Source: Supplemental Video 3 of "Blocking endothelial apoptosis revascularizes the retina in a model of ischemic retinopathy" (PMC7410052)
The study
The authors use mouse oxygen-induced retinopathy, in which pups breathe high oxygen from postnatal day 7 and the retina becomes hypoxic on return to room air. They ask what endothelial cell apoptosis contributes, using mice lacking BAK in all tissues and BAX in endothelial cells, which blocks BCL2-pathway apoptosis in those cells.

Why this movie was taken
To follow the apoptosis-blocked endothelial cells live. Bak–/– Bax iEC/iEC mTmG pups (tamoxifen at P2 and P3, Cdh5-CreERT2) had 48 h of high oxygen (about 74%), then 12 h in room air; retinas were explanted, flat-mounted and imaged at once by confocal microscopy (10x objective). The signal is membrane-targeted EGFP in Cre-recombined endothelial cells, apparently shown in inverted grey (dark = signal). Single panel; one image every 30 min for 5 h; time 0 is 12 h after return to room air. No clock or scale bar is visible in the first and last frames. Black, red and blue arrows in the first frame were added by the authors.

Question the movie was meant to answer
What do these endothelial cells do, in shape, position and contacts, during the 5 h imaged?

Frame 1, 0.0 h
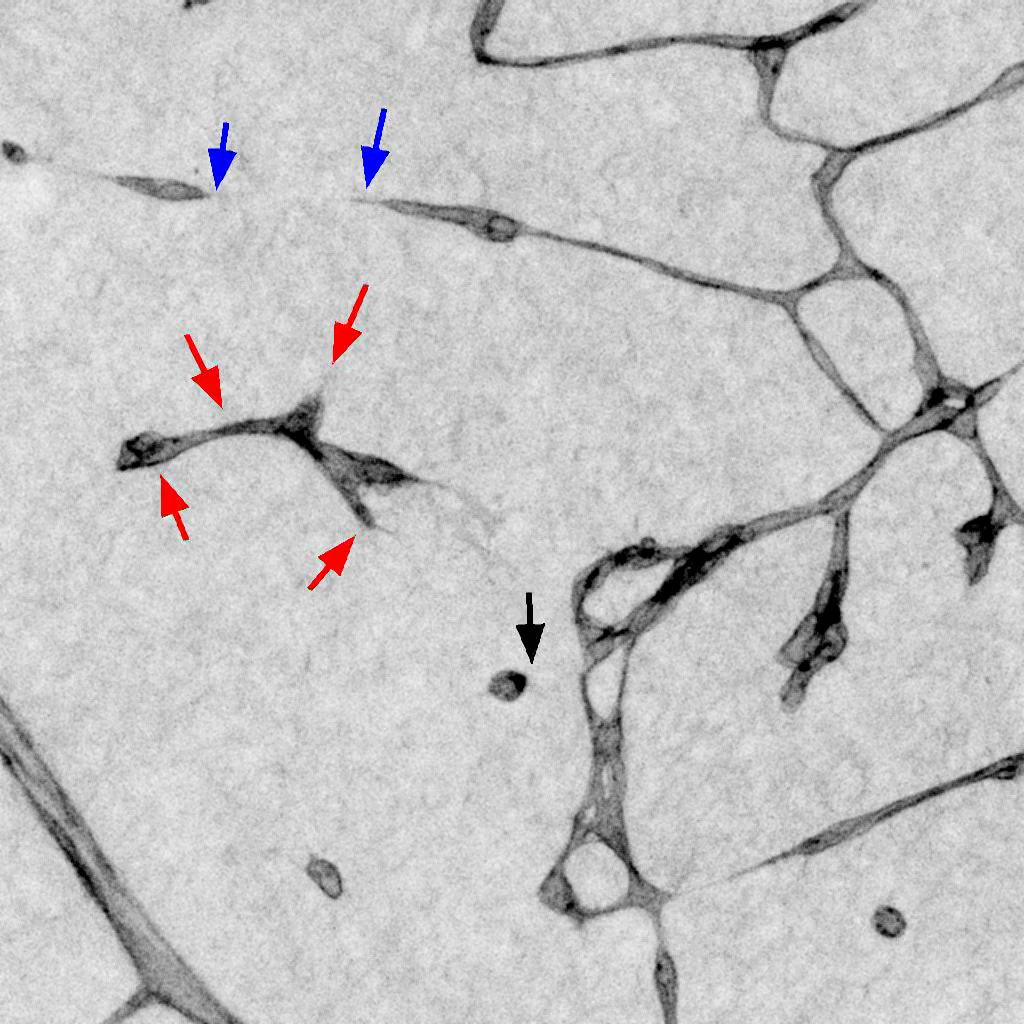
The surviving endothelial cells form a broken capillary network in a retina 12 h into relative hypoxia. Normally these cells line perfused tubes, held together by junctions and sustained by VEGF from the surrounding glia and neurons. From other work, high oxygen suppresses VEGF, and immature capillaries regress as their endothelial cells retract or die. Without BAK, and with BAX deleted in endothelium, the cells cannot use the mitochondrial route to apoptosis, so cells stranded by regression can persist. Returning to room air should raise VEGF, and the movie asks what these cells then do.

Membrane EGFP shows several states side by side. A thin-walled network with small loops remains, near a wider vessel, and some of its branches end blindly in thick, folded tips, probably clustered cells. An island of several cells lies detached, bearing short processes (red arrows) and a faint trailing strand. Single cells sit rounded and alone, one beside the black arrow. Elsewhere two spindle-shaped ends taper toward each other across a gap (blue arrows), perhaps along an empty basement-membrane sleeve, which this label would not reveal.

One frame cannot separate retraction from regrowth. The explant also lacks blood flow, so any movement will occur without perfusion.

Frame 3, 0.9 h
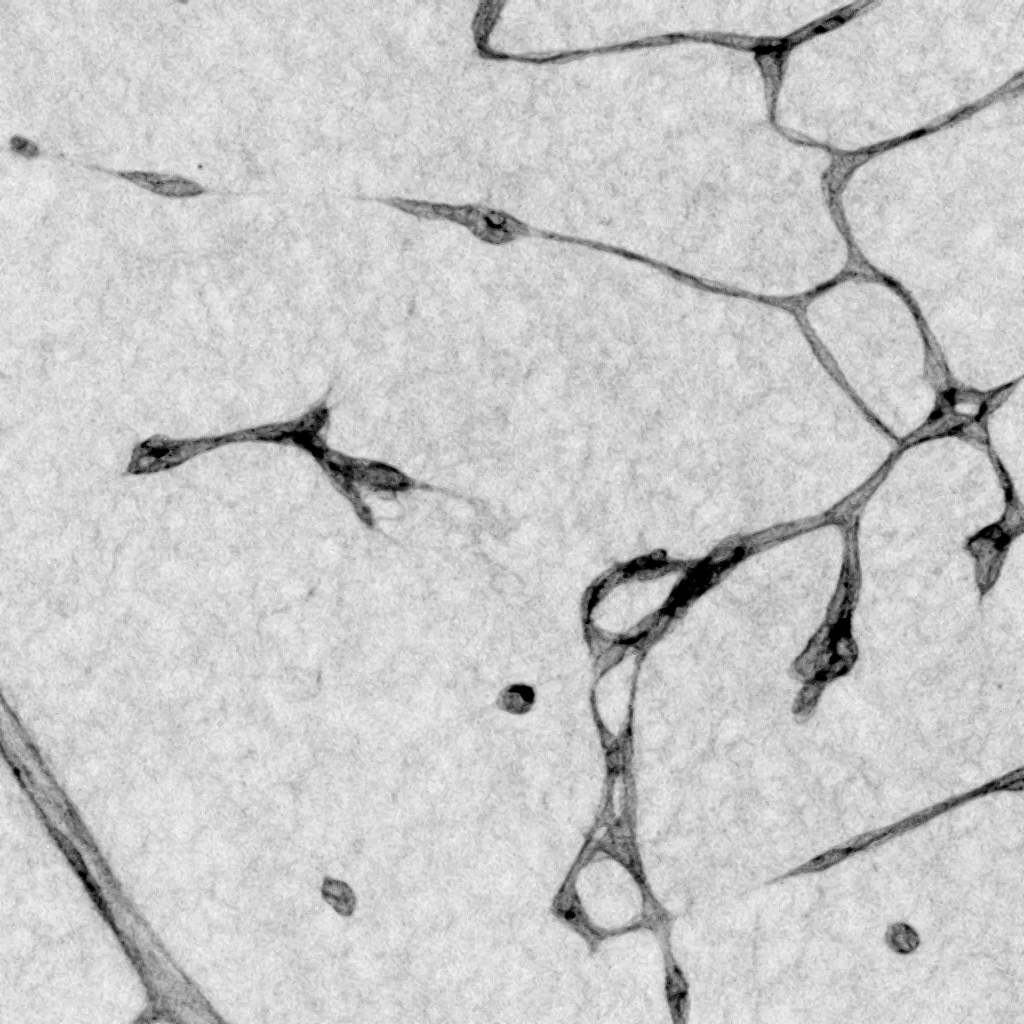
The endothelial cells are probing with their thinnest processes while their bodies stay put. The opening image is shown twice, so this is probably only the first 0.5 h. Each of the two facing spindles now sends a fine filament a short way into the gap, but no thread can be told from background across the middle, so they are not yet bridged. Probably these are filopodia on a shared track, although the sharper image could also be revealing filaments that were already there. The blunt clustered tip near the right edge now ends in a fine spike, and the detached island carries slender projections. This actin-driven probing fits cells responding to returning VEGF, though the label cannot show that signal.

Contacts are also being lost: the tapered branch facing the lower loop had a faint strand reaching that loop, which is gone, leaving a shorter free tip. Extension and withdrawal therefore coexist, so not every free end is a sprout.

The isolated round cells keep intact outlines without fragmenting. Their displacement matches drift of the nearby tissue, so they survive but show no clear migration.

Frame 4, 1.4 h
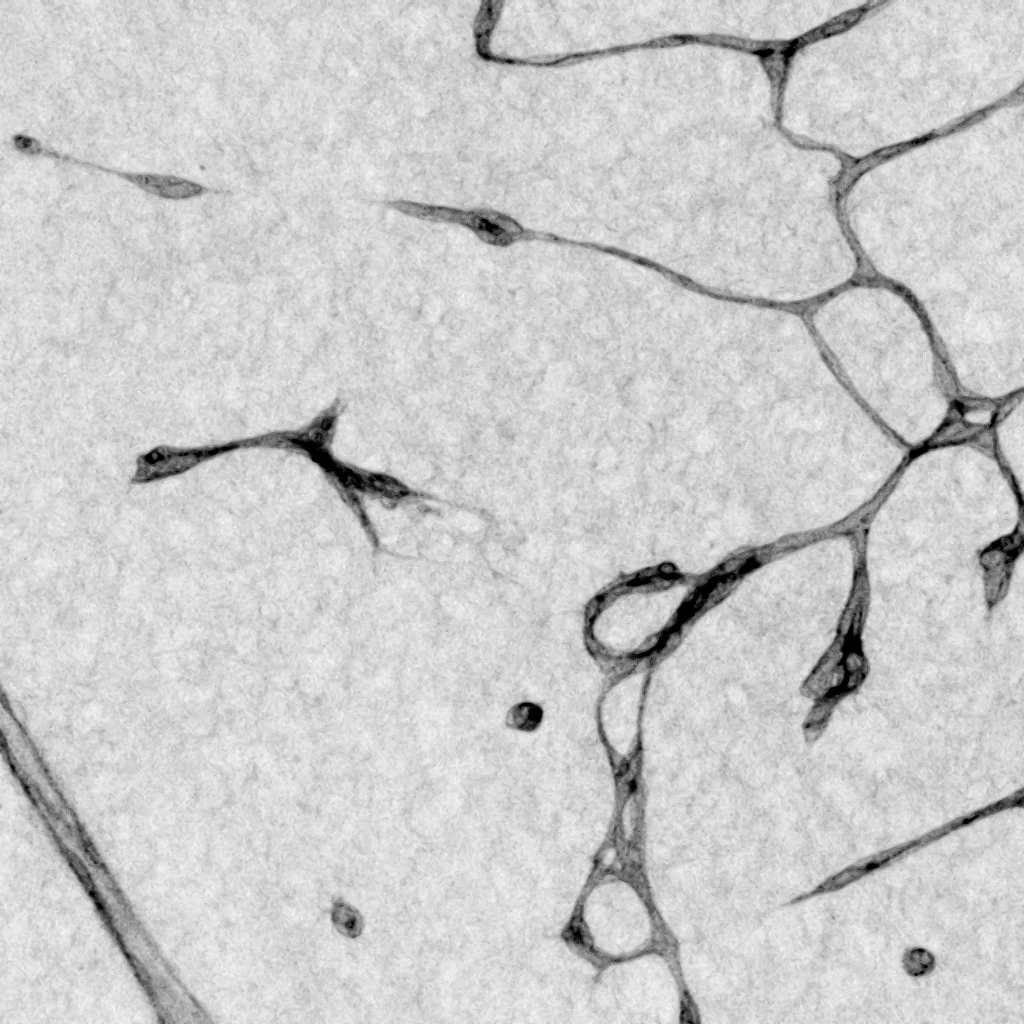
The detached island is now the most active group: its cells are sending out fine processes while the connected network mostly holds its pattern. One leg has lengthened beyond the shift of the surrounding tissue, and a thin filament runs sideways from its tip. Beside it, a lacy set of fine membrane strands is clearer around the island's tapered end. Probably these are actin-rich filopodia exploring matrix and glia. So the cells survive without a visible connection to the network and still build protrusions, though nothing yet shows that they have reached a partner.

The facing spindles come no closer; the space between their solid tips has widened slightly, and their fine filaments still end in it without meeting. Shared elongation has therefore not yet become closure. On the far side of the detached spindle, a strand to a small round body is now distinct.

The clustered tips, the tapered branch and the lone round cells mainly follow stretching or drift of the explant, so they show neither clear advance nor migration.

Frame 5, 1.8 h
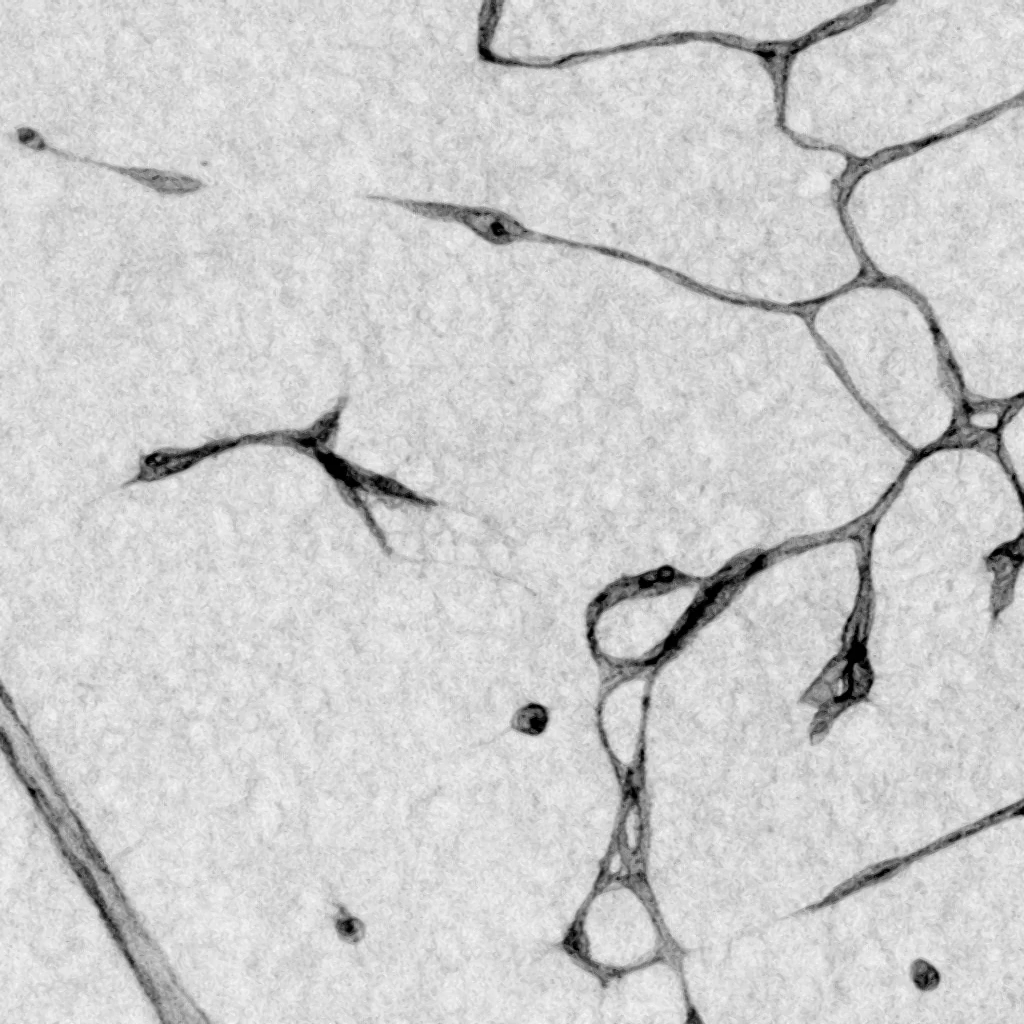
Probing has spread from the detached island to cells elsewhere, including one that had seemed inert. The lone round cell below the island now has a hair-thin process on one side, and another round cell bears a short spike. So at least one isolated cell can probably still polarise its cytoskeleton, though neither cell body has clearly moved.

The island is extending at both ends: its far end has sharpened into a point with a faint filament, and the strand beneath its legs now reaches further toward the network's folded loop, without visible contact.

The connected spindle's tip has advanced into the gap while its cell body drifted slightly the other way, so the cell is elongating. Its partner's fine tip has withdrawn by about as much, so one cell's gain is cancelled and the gap stays as wide as before. In the clustered blind tip, membrane folds have reshaped and fine side spikes appeared, suggesting cells shifting within the cluster. Returning VEGF could drive this, but explant injury or matrix cues could too.

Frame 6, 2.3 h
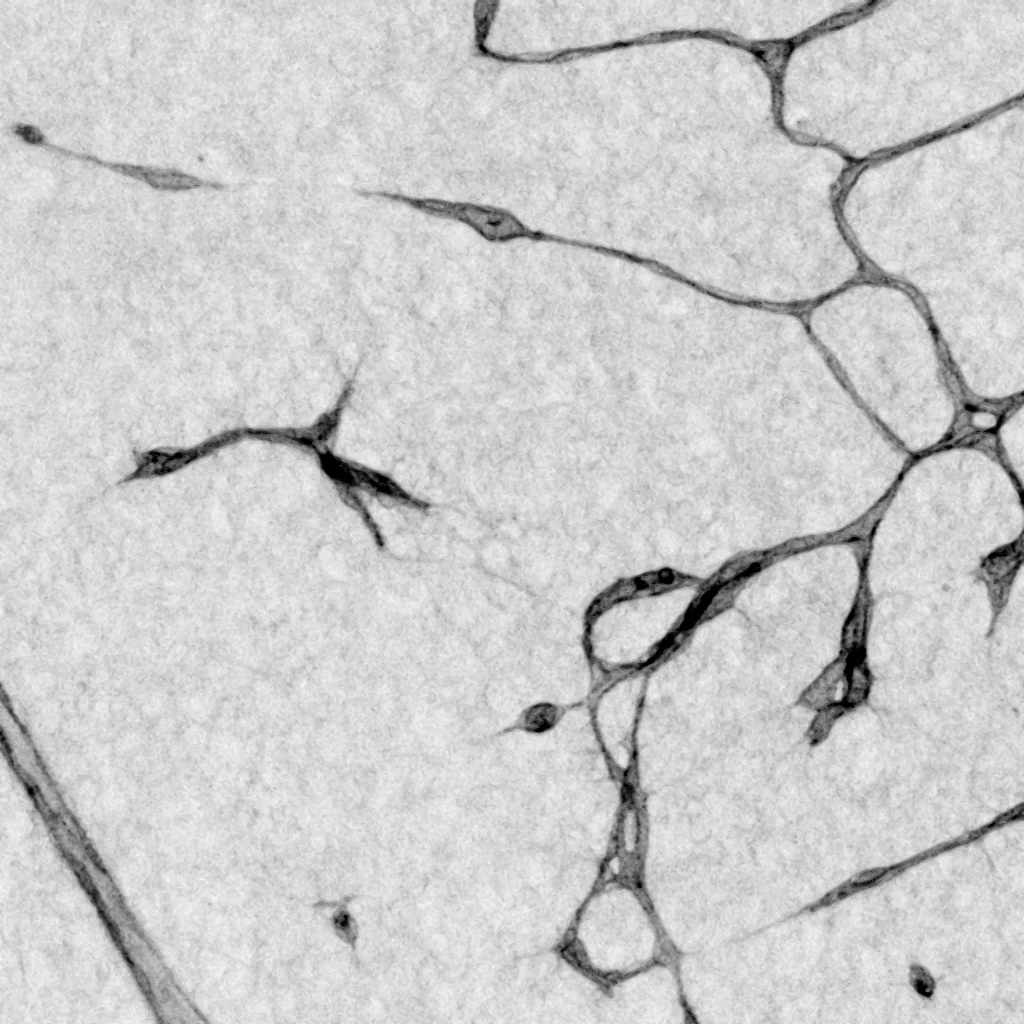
The lone round cell below the island has polarised and appears to have made contact with the network. It is now a spindle with a process at each end: the earlier one trails away from the network, while a new one reaches the wall of the nearest loop. Its body has moved toward that loop while the surrounding tissue drifted slightly the other way, so this is real migration. Probably an actin-driven protrusion found the vessel and tension is drawing the body in. Overlap at this resolution cannot prove a junction or a shared lumen.

The other two round cells have also lost their rounded form, one spiky and one elongated, so the seemingly inert singles were viable and responsive. The island's upper arm now carries long filaments.

Both facing spindles have advanced their tips, and the gap narrows for the first time, by about a fifth. The tapered branch again sends a faint strand toward the lower loop, suggesting its earlier loss was temporary.

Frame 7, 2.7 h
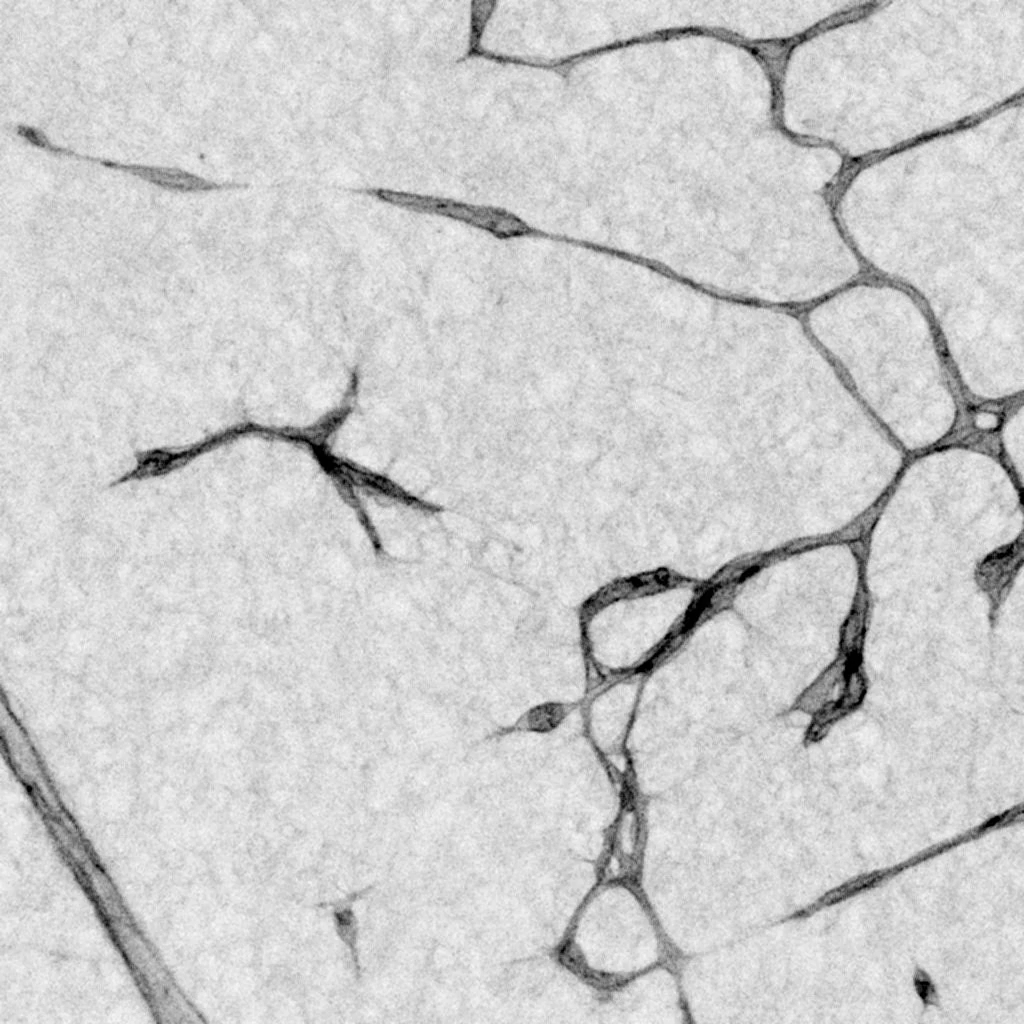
The endothelial cells are now moving cell mass into the processes that earlier only probed. The tapered branch has thickened and pushed its tip toward the lower loop, and the faint strand ahead of it now appears to reach the loop wall. The connected spindle has grown slimmer as its bulk shifts toward the gap. Its partner's body has also moved inward, more than the nearby tissue drifts, and its drawn-out tip narrows the gap by another fifth, though no thread can be followed across the middle. These cells may be following empty matrix sleeves, with actin protrusion leading and contraction bringing the body along, but neither is labelled.

The formerly lone cell keeps its link to the loop. The link is now shorter and broader, which strengthens the case for a stable attachment, though a lumen remains unproven. The other two singles are more drawn out, with pointed processes.

The island's leg toward the network has lengthened, while the filaments on its upper arm have shortened, so its probing is becoming less even. In the blind cluster the slit between folds has narrowed as an outer edge sends out a fine filament, so the cells are rearranging, not simply drawing together. The connected network is also joining in: more fine spikes line its walls, including a new one at the bent corner above the spindles.

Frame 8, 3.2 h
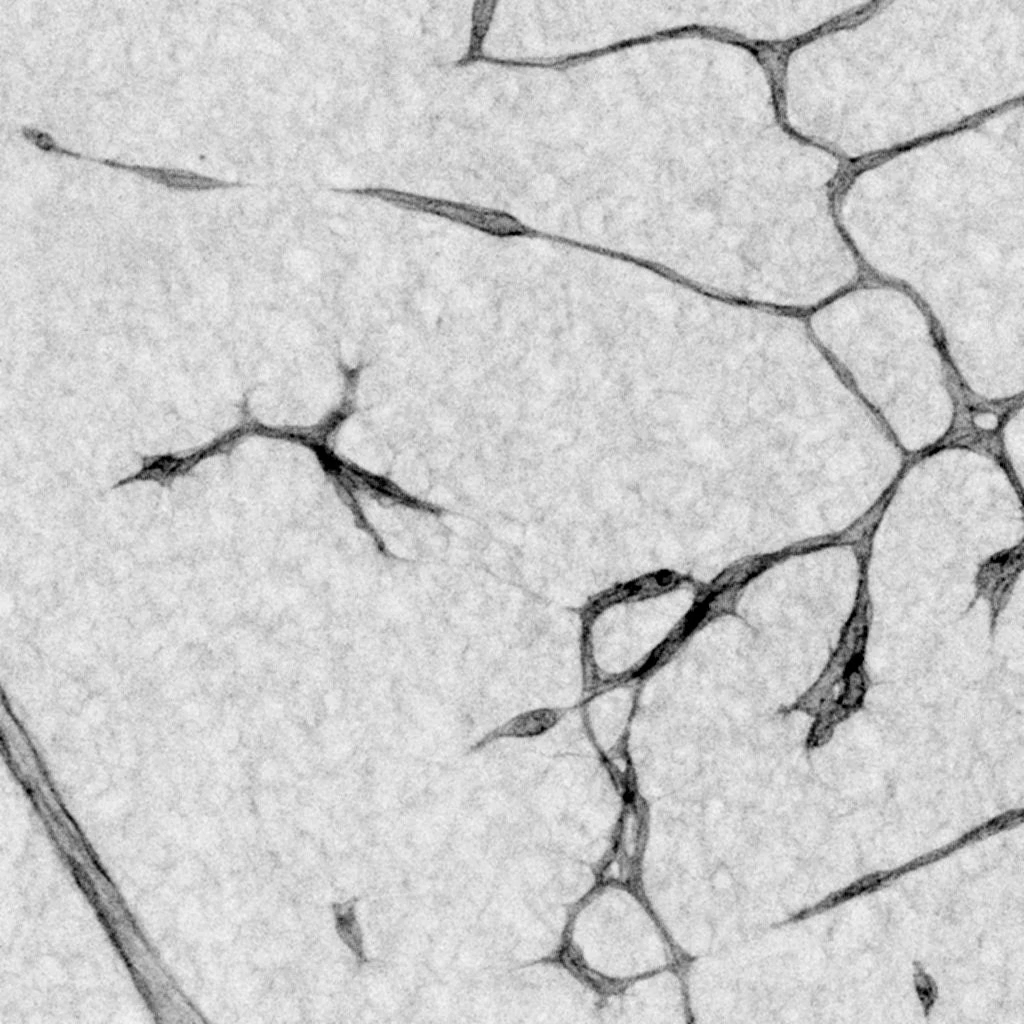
The endothelial cells are probing from both sides of their gaps, and the detached island has almost reached the network. The filament from its leg points to the folded loop's corner, where the loop has put out a short spike of its own, but a small space still separates the two ends. This is probably filopodial searching, the step before contact, and either side could be responding to the other or to a shared track. The island's upper arm has forked and a new spike has risen along its back, so it has not committed to one direction.

The connected spindle has pushed its tapered end forward while its partner's tip holds, narrowing the gap by roughly a sixth. The connected cell's bulk stays almost still: elongation now outpaces body movement.

The blind cluster has fanned out with spiked edges. A neighbouring blind tip and the loop wall also bear stronger spikes.

The newly attached single cell has stretched outward and its link has lengthened, which weakens my idea that tension was drawing it in; it may be anchored there while extending away.

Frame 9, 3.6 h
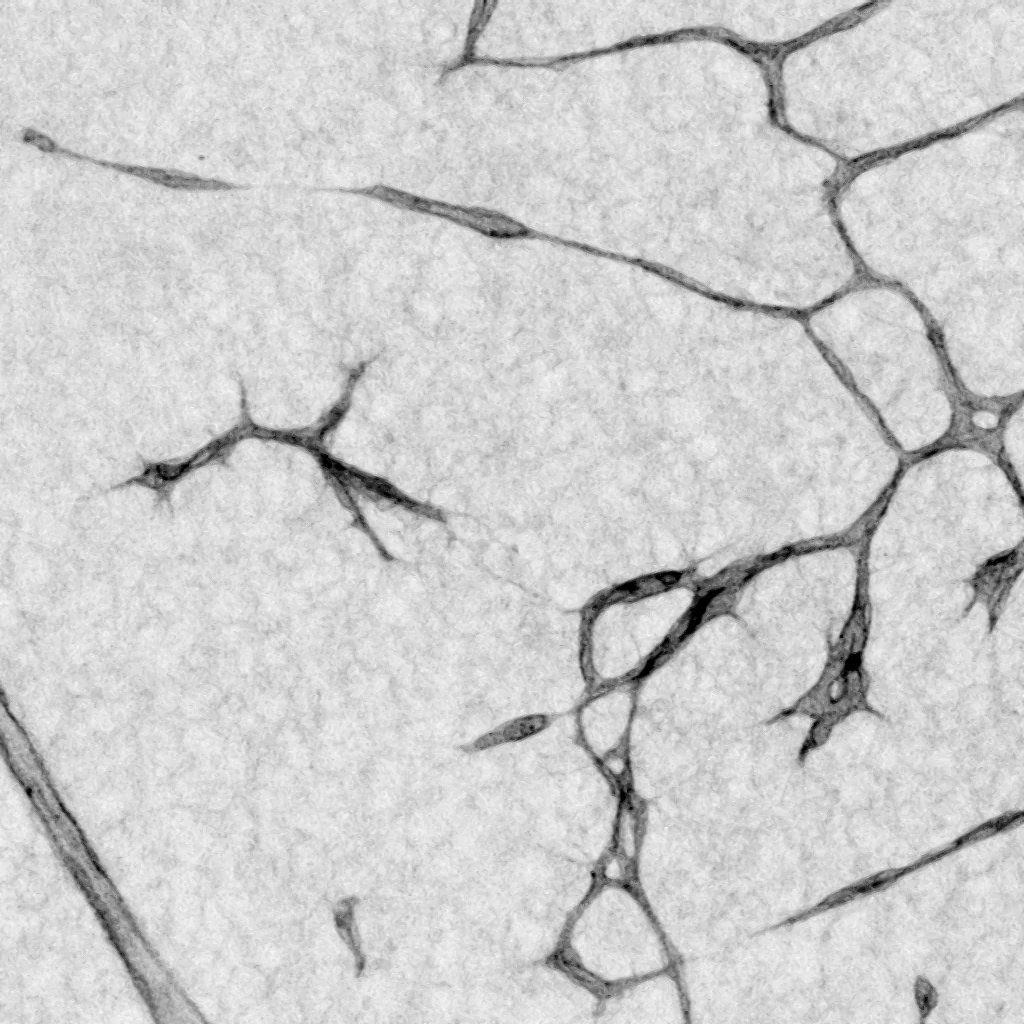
The endothelial cells keep extending, but the island and the folded loop have still not joined. The island's strand persists without thickening, looks beaded and interrupted, and stops just short of the loop's spike. It is probably still a searching filopodium, not a junction that cells have moved along. The island's other ends stay active: the far tip has grown a longer filament, and the back spike and upper arm have lengthened.

The attached single cell has shifted its body outward, further than the nearby loop drifts, and its link has become longer and thinner. This strengthens the anchored-but-leaving reading and weakens the stable attachment I proposed at 2.7 h; the link may yet break.

The connected spindle sends a fine tip further across the gap, so a faint thread nearly spans it for the first time, though its middle stays at the detection limit. The tapered branch also advances toward the lower loop beyond tissue drift.

In the blind cluster, longer spikes and a persistent opening between folds suggest continued rearrangement, though the opening need not be a lumen. One lone cell has lost its upper process, so its probing is reversible.

